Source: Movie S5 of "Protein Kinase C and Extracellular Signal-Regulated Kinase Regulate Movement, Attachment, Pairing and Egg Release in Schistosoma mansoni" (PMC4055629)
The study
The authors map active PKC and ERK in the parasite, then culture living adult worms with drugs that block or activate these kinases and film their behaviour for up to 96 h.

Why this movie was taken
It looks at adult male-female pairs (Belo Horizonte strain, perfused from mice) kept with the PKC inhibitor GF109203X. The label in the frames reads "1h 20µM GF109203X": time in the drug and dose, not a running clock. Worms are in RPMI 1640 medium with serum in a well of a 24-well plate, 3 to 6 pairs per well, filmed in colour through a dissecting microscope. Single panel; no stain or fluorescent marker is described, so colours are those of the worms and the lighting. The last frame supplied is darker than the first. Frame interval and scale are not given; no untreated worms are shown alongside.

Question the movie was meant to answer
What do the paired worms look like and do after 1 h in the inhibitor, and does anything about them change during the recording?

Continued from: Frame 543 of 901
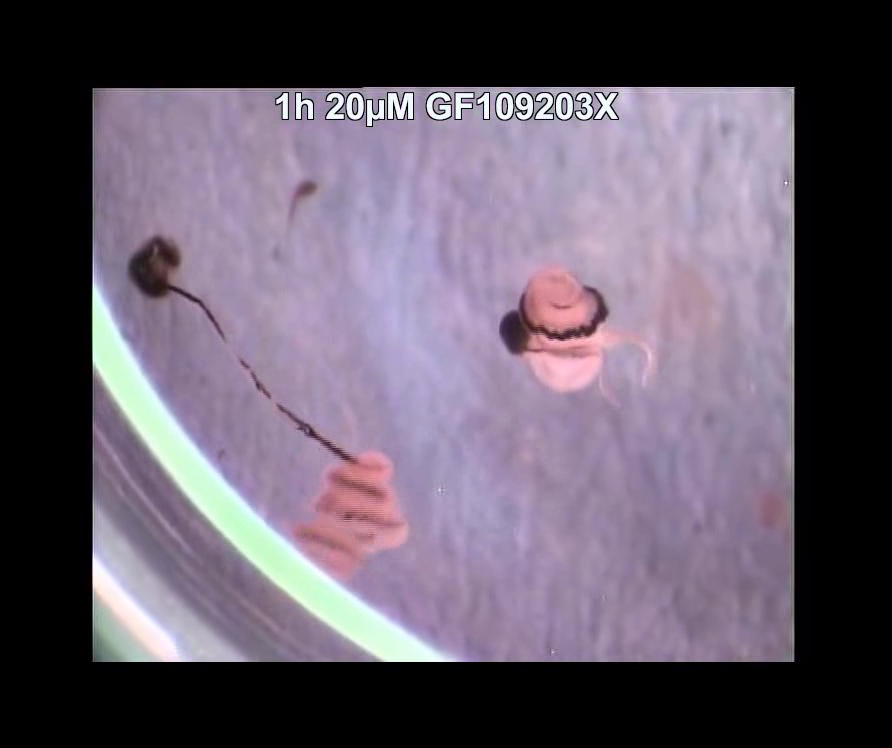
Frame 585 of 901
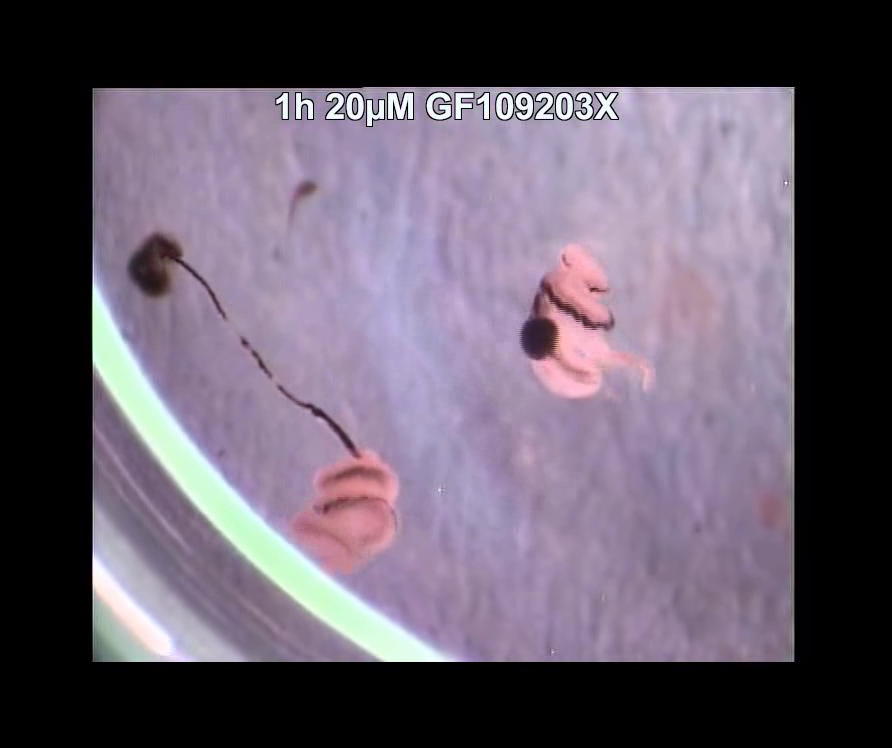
The second pair now makes the larger movement, so phasic contraction isn't confined to the nearer male. The second male's upper coil first tips until its flat face shows, by 557-564, then tilts back. From 571 it rises into a cone, and between 578 and 585 it quickly extends into a narrow, notched tip, with clefts opening between the turns. The inner turns of a flat spiral probably telescope outward as longitudinal muscle relaxes and circular muscle squeezes. His female's dark mass swings across his flank and the band of her gut stays on his turns, so they remain together. The longer thin process shortens by 557, then partly re-extends with a hook.

The nearer male rolls in his splayed lower turn by about 557, then stays packed with only small adjustments, a longer contracted pause. His female stays attached, but her head end crosses the pool of shed pigment and her strand now leaves it on the opposite side. Her gut ring is no longer open, so she has probably rolled about her long axis as well. The pool itself grows little now, suggesting that regurgitation has slowed. Neither pair crawls.

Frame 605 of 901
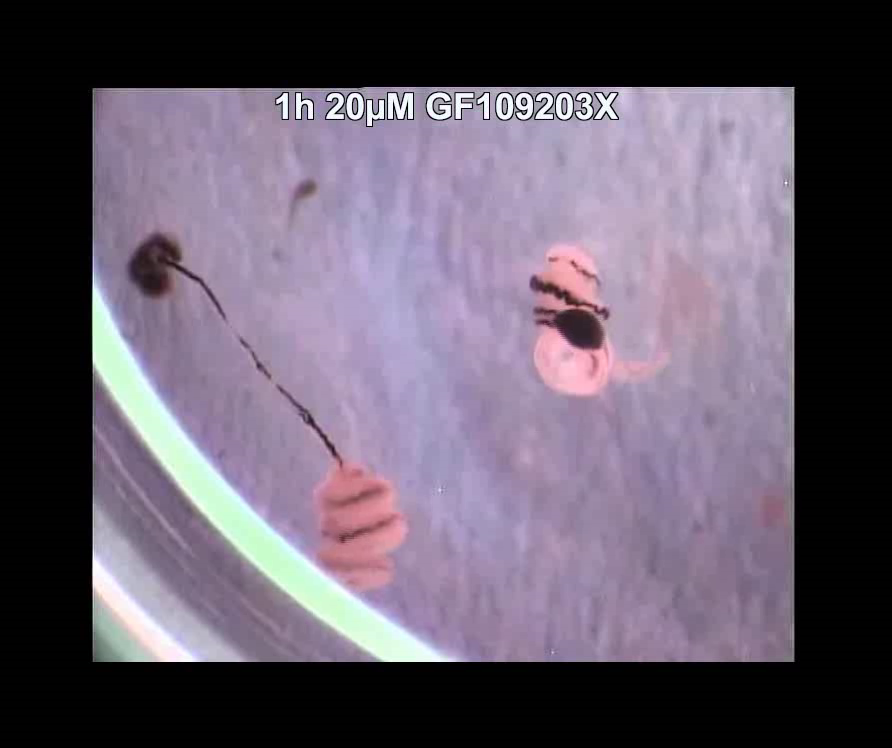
The second male rolls about his coil's long axis, quickly until about frame 592 and then slowly. His flank turns to show the flat spiral of his lower loop, and the female's dark mass rides across him. Several scalloped dark bands come into view, one above another along his turns. They are probably her gut following his helix, so more of her may lie along his body than the single band suggested. The cone I attributed to telescoping now looks like a stacked corkscrew, so rolling may explain part of that earlier shape change. The thin process unhooks and reaches outward by 592, then curves gently, still without gaining a hold.

The nearer male draws his lower turn under the stack by about 592, ending as an even zigzag that tilts by 605. The long female stays attached and straightens as her attachment shifts. Her gut ring reappears late, which fits her rolling about her long axis.

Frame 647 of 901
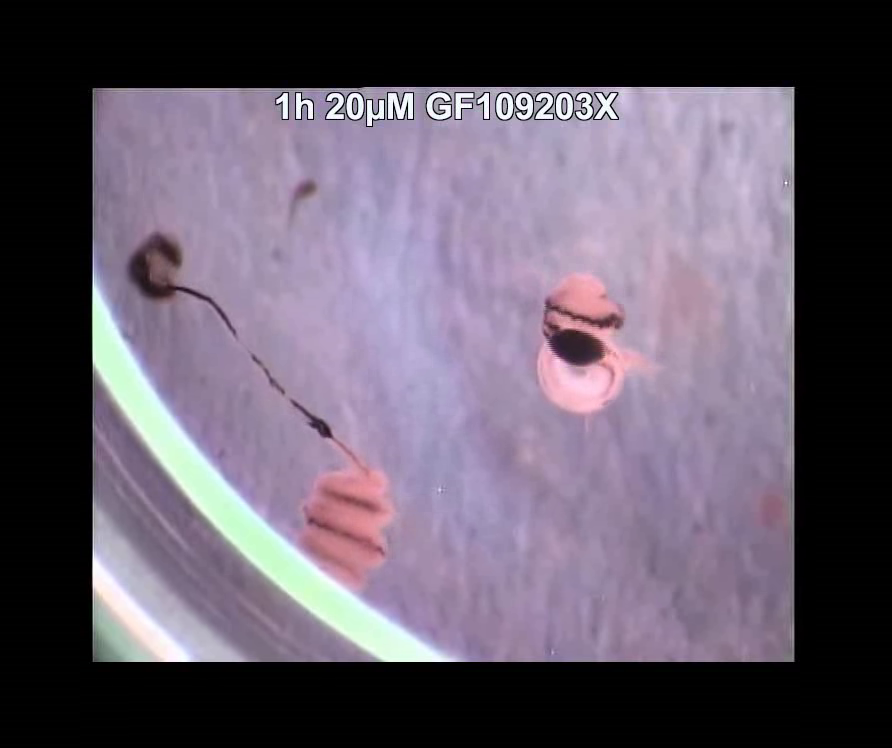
The long female's gut is now shifting its contents toward her head. At frame 605 the gut is dark all the way to the male. Between about 626 and 640 the stretch between her gut ring and the male turns pale, while a dark clump builds where the ring had been. That stretch keeps almost the same length, so contents have probably been squeezed forward by gut or body-wall contraction, rather than an empty section sliding from his canal. Filling may therefore also have contributed to the ring's earlier disappearance, which I put down to rolling. Her head sweeps to the edge of the shed pigment, clearing a pale patch and leaving an open crescent by 647, but she stays attached.

The second male holds his corkscrew until about 626, then shortens abruptly by 633. His tip folds into a notched dome, and the dark bands of his female's gut crowd together, fitting rapid longitudinal contraction. The thin process also retracts, and a finer one appears beneath the lower loop by 640.

The nearer male only tilts his packed zigzag, without another opening cycle. Neither pair uncoils or crawls.

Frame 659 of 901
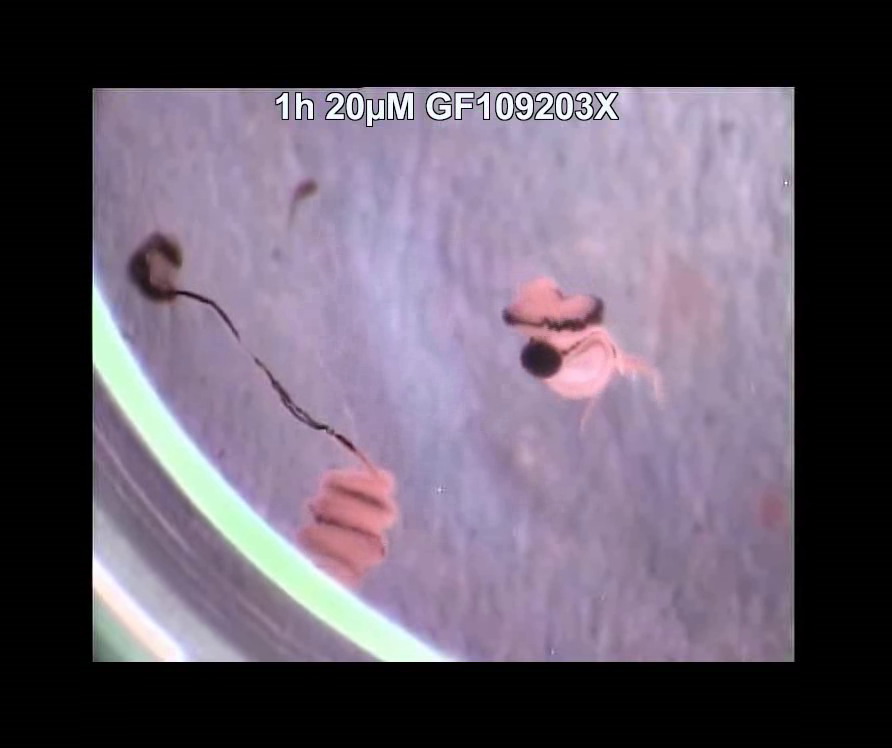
The long female's gut contents now shift partly back, which supports active squeezing and relaxing of gut or body wall. From about frame 651 the dark clump beside the gut ring thins out. Dark material re-enters the pale stretch next to the male, leaving only a short pale piece by 659. On the head side of the ring, two thin dark strands separate into a long, narrow loop. These are probably her paired gut branches, seen now that the clump no longer hides them. The branches lie toward her free end and a single strand runs to the male, which strengthens the idea that her hind body is the part he holds. She stays attached, and her head barely shifts at the edge of the shed pigment.

The second male pivots quickly until about 653, then slowly. His notched upper turn swings toward the other pair and broadens, and the female's dark mass rolls to the edge of his lower loop, where a dark line joins it. Both thin processes lengthen, the longer one hooking downward, without gaining any visible hold.

The nearer male stays packed, so his contracted pause continues.

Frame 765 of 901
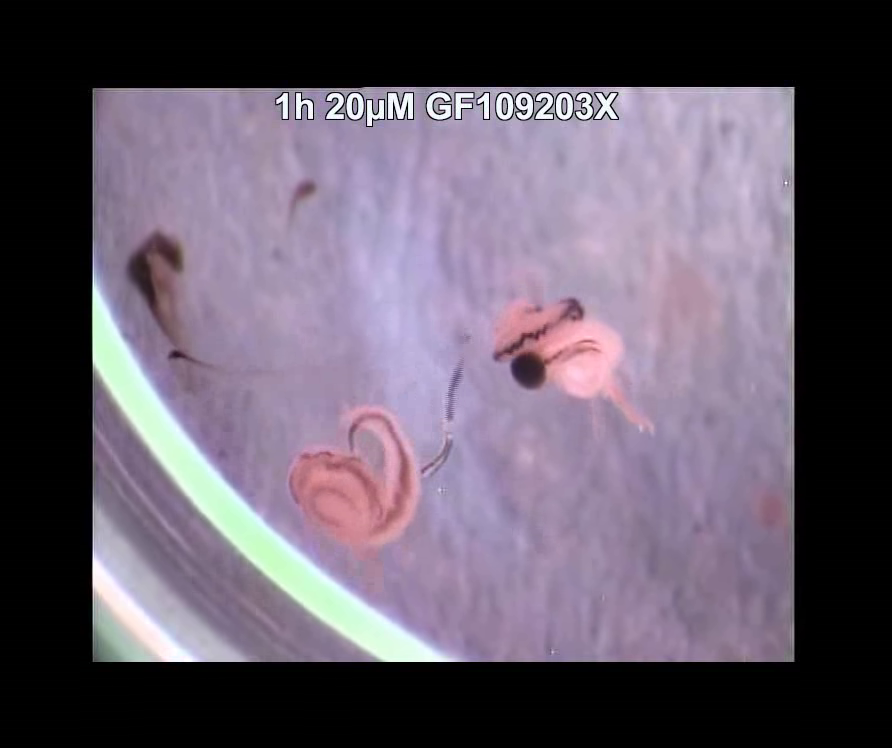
The long female leaves the pigment she has shed and swings toward the second pair, still joined to the nearer male. Between frames 693 and 711 her head sweeps toward the well wall, drawing the loose pigment out into a tapered, translucent tail. From about 725 to 741 a second, smaller dark spot collects at her tip, probably another bout of regurgitation. She then moves off, and a fine dark trail stretches from that spot toward her moving head by 747. By 765 she has crossed the male's arm and points toward the second pair, and the trail fades out in the medium. The pigment keeps its shape without her, which confirms that it was never part of a worm. Her front half blurs, so some of her length may be tilted out of focus.

The nearer male's contracted pause ends. After small adjustments, his upper turns unfold between 730 and 747 into a long arm that hooks inward by 765, while the rest turns into a flat spiral. This is his largest relaxation, so "middle turns never unfold" was too strong. The stripe along his arm persists and may be his own gut, his canal or the female's hind body.

The second male telescopes and tilts slowly; his pair's process reaches, then broadens, without visible hold.

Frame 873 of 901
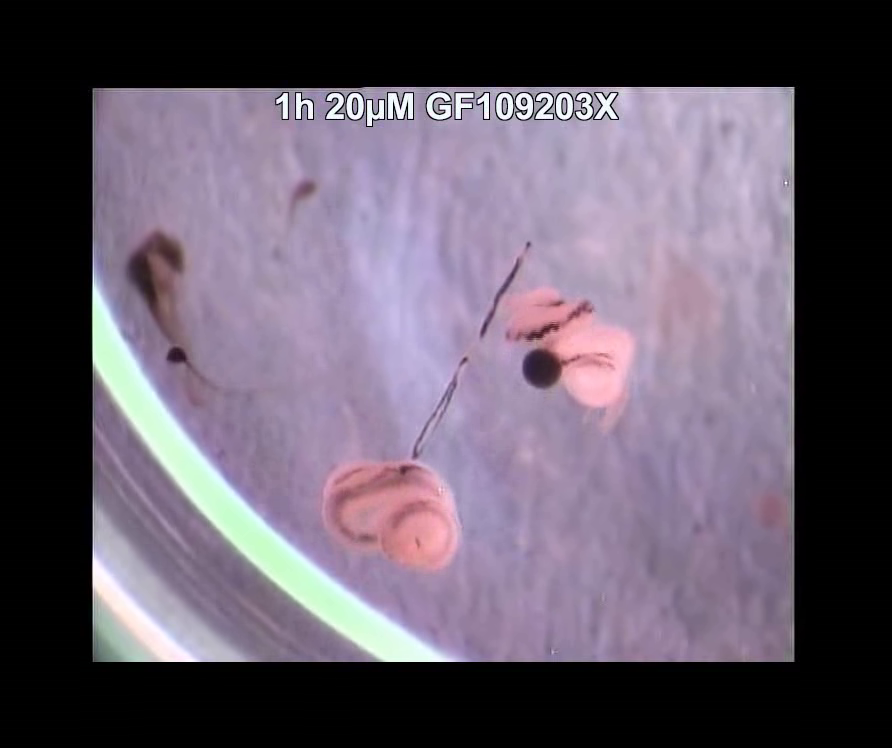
The long female remains held by the nearer male at her hind end. She straightens quickly to about frame 801, crossing the second male's upper turn, then drifts clear of it without gripping. Her exposed length at the end of the swing is about what it was before, so her short look at 765 was mostly tilt. Her free tip is intact: pale, with a small dark spot, like the head of the untreated female at 1 h. Behind it the gut is a single dark piece, then a pale gap, then two strands near the male, the same order seen from head to midbody in that untreated female. This supports her hind body being the part in his canal. The shed pigment stays where she left it, and its second, smaller spot only spreads slightly, as loose material would.

The nearer male folds his arm in by 783, reopens to about 837, closes by 855 and opens again by 873, so his cycling persists. The second male stays coiled while his pair's process retracts. Neither pair crawls.

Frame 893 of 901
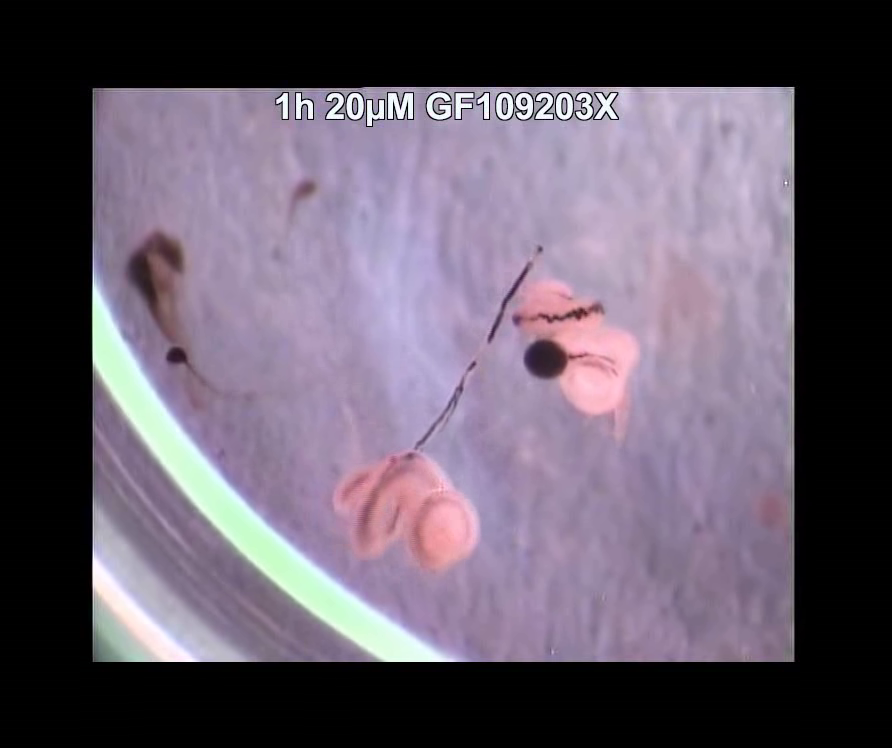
The nearer male ends his open phase with another rapid contraction. His loop hardly changes until about frame 886, then narrows into a steep arch by 893, with another turn exposed beside it on the side of the well wall. His flat spiral pivots at the same time and its central mark disappears from view, so the whole coil is tilting as well as bending. Longitudinal muscle on the inside of the bend probably drives this, with slow holding and quick shortening still alternating an hour into treatment.

The long female stays attached and keeps nearly the same exposed length, swinging slightly toward the second pair as his body shifts. Her two gut strands draw together or cross near him, fitting a small roll or local squeeze, while the pale gap persists.

The second male gradually tilts his upper turn, reducing two visible gut bands to essentially one. His pair's process extends slightly again, but neither pair uncoils or crawls.

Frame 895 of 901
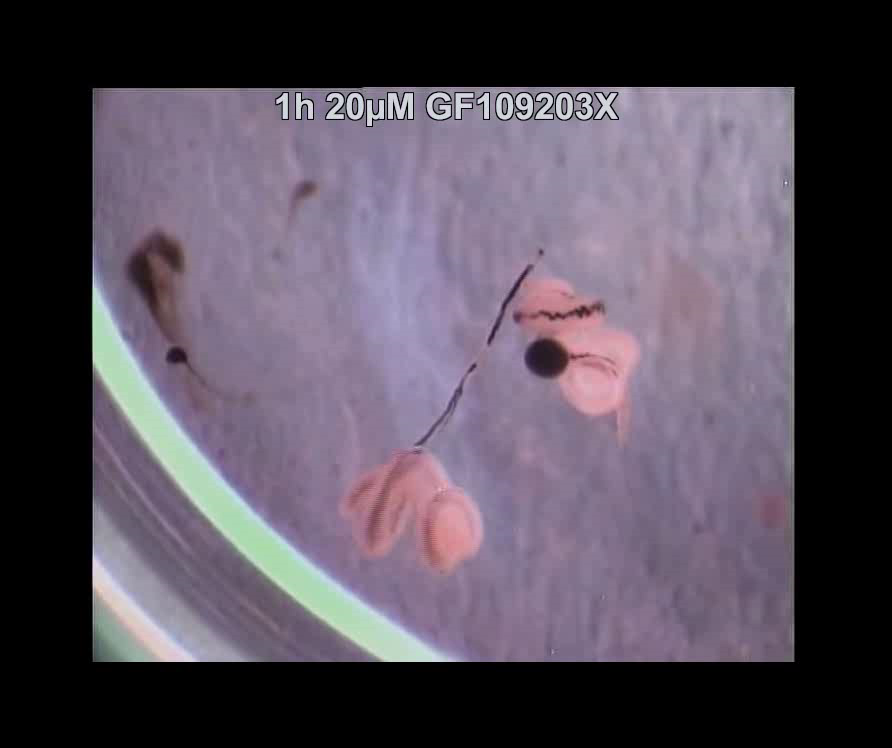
The nearer male is still in the rapid contraction that began after frame 886. In just these two frames the steep arch narrows further, its two limbs press almost together, and the turn nearest the well wall is drawn in toward the rest. His flat spiral turns from a round face to an upright oval as it swings slightly away from the arch, so the coil keeps rotating while it shortens. Longitudinal muscle on the inside of the bend is probably still pulling. This again fits the cycle's fast closing phase, although too few frames remain to show whether he packs fully.

The long female stays attached with her exposed length and pale gut gap essentially unchanged, so the hold on her survives this contraction too. The second pair barely changes; its thin process may extend slightly. All the worms look duller because the clip is fading out, which is not evidence of tegument darkening or death.

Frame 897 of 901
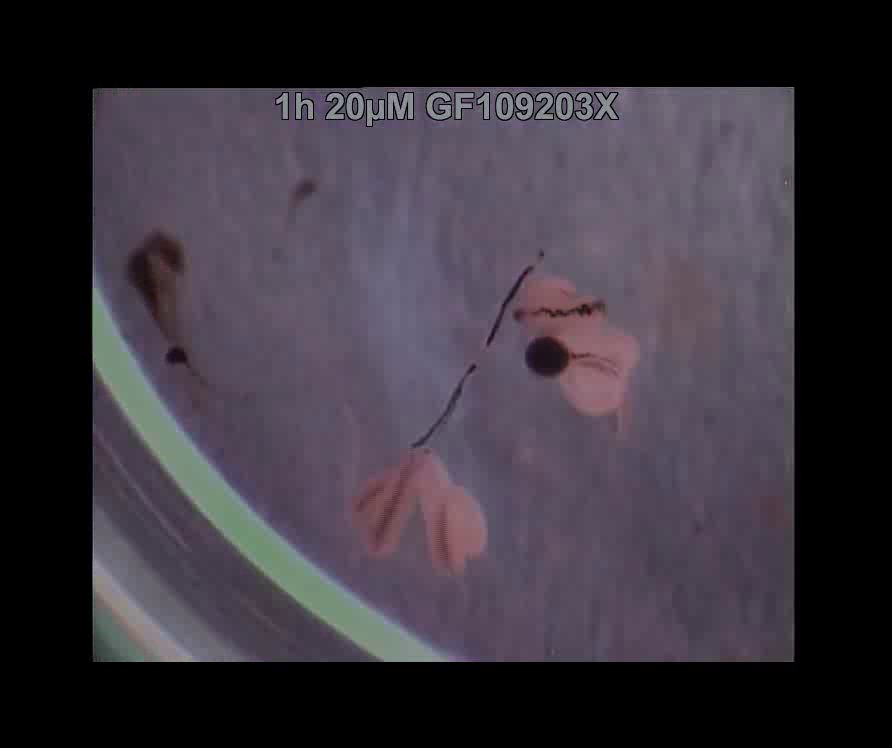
The nearer male is still contracting and rotating, but his coil has not yet packed into a single stack. The turn nearest the well wall draws in a little further and the arch's limbs stay pressed together. Meanwhile his spiral swings nearly edge-on, its rounded face giving way to a narrower lobe with a dark stripe along it, and the cleft between it and the arch stays open. Longitudinal muscle probably shortens each part separately while the region joining them stays bent, which again fits strong but poorly coordinated contraction.

The long female stays attached at nearly the same exposed length. Her two gut strands look closer together beside him, perhaps through a slight roll as her attachment shifts. The second pair holds its posture.

The fine trail of pigment she left behind becomes harder to see, but the clip is fading out, so this isn't evidence that it has dispersed.

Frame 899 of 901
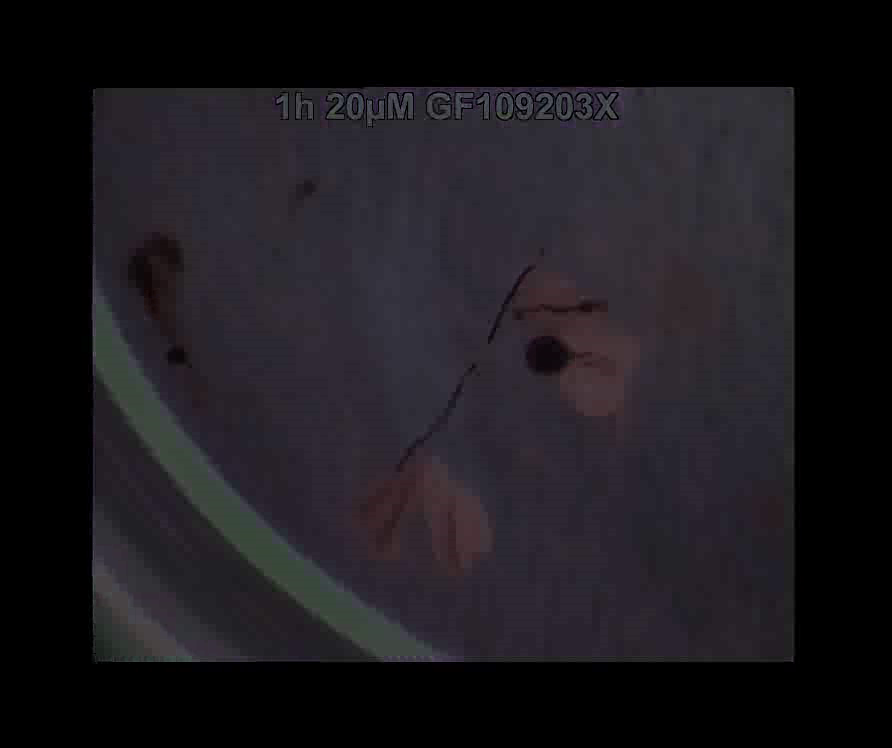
The nearer male is still contracting, and his two folded parts now draw closer together. The region joining them bunches up and broadens, and the cleft that stayed open at frame 897 narrows from its inner end, which fits longitudinal shortening spreading into the bend itself. His spiral still lies nearly edge-on, so rotation has slowed more than shortening. The turns are not yet one packed stack, and the clip is ending too soon to show whether they become one.

The long female's visible strand now reaches a little further down beside him, toward the well wall, and kinks slightly there. Probably his contraction has pulled or turned her attachment, exposing slightly more of her, but she is not released. Her free end and pale gut gap hardly move.

The second pair holds its coiled posture. Its gut band looks smoother and the thin process vanishes, but the deepening fade-out could cause both, so neither counts as a response.

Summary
In a schistosome pair, nerves and opposing body-wall muscles let the male bend, grip and hold the female in his ventral canal. After 1 h in GF109203X, both probable males are tightly coiled from the first frames, fitting sustained longitudinal contraction. Neither is paralysed. The nearer male repeatedly loosens and repacks his turns (about frames 127–437), often opening slowly and closing fast. He pauses around 585–659, unfolds furthest by 765, cycles again and is contracting as the clip ends. The second male telescopes, rolls and shortens (frames 557–633) but never uncoils.

The long female stays joined to the nearer male by her hind body, with her front half far outside his canal. From about frame 73 she expels dark material at her free tip, almost certainly haemozoin regurgitated through the mouth. It builds into a spreading pool until about 600. Her head moves through it, sweeps out by 711, drawing pigment into a tail, leaves a second small spot by 743, then swings toward the second pair. Neither pair gains a visible hold or crawls. The short dark smear lying apart never moves and has a similar fading tail, so it is probably an older deposit.

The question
The movie answers this partly. It shows clearly that the pairs are coiled but contractile, with one female's front half exposed and the other lying mostly along her partner's canal (frames 3, 341, 543). During the recording, the nearer male unfolds most by 765 but is contracting again by 899. The clearest lasting change is that the long female empties part of her gut into the well. I see no steady recovery or progressive paralysis; darkening at the end is a fade-out. The study's separate films help: at 1 h an untreated pair is an open, smoothly bending curve with only the female's front end out, whereas stacked or tight coils also appear at 5, 20 and 50 µM. That makes a drug effect on coiling likely. This clip alone, without a pre-drug view or time scale, cannot show that PKC is the target or that movement rate changed.

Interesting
1. The nearer male cycles while the second pair moves on its own schedule: their frame-to-frame movement is essentially uncorrelated. A local nerve or muscle rhythm may survive when whole-body coordination fails. I am fairly sure of the cycling, less so of its source. Tracking curvature with a known frame rate, with and without drug and neuromuscular blockers, would test this.

2. The long female regurgitates. The deposit starts where no worm lay, grows as the front of her gut clears, and stays behind unchanged when her intact, pale tip leaves. I am confident of this, but not that the drug causes it: regurgitation is normal in schistosomes, which have no anus (PMC4133383), and handling such as a temperature shock can induce it (PMC4309203). I saw none in the short untreated 1 h clip, but that is one pair. Counting expulsions in treated and control wells would test it.

3. Her gut contents move toward the head by 640 and partly return by 659, so something squeezes them both ways. Gut peristalsis or body-wall contraction could do it; I am moderately confident that contents moved. Close-up imaging of labelled gut contents and muscle would separate the two.

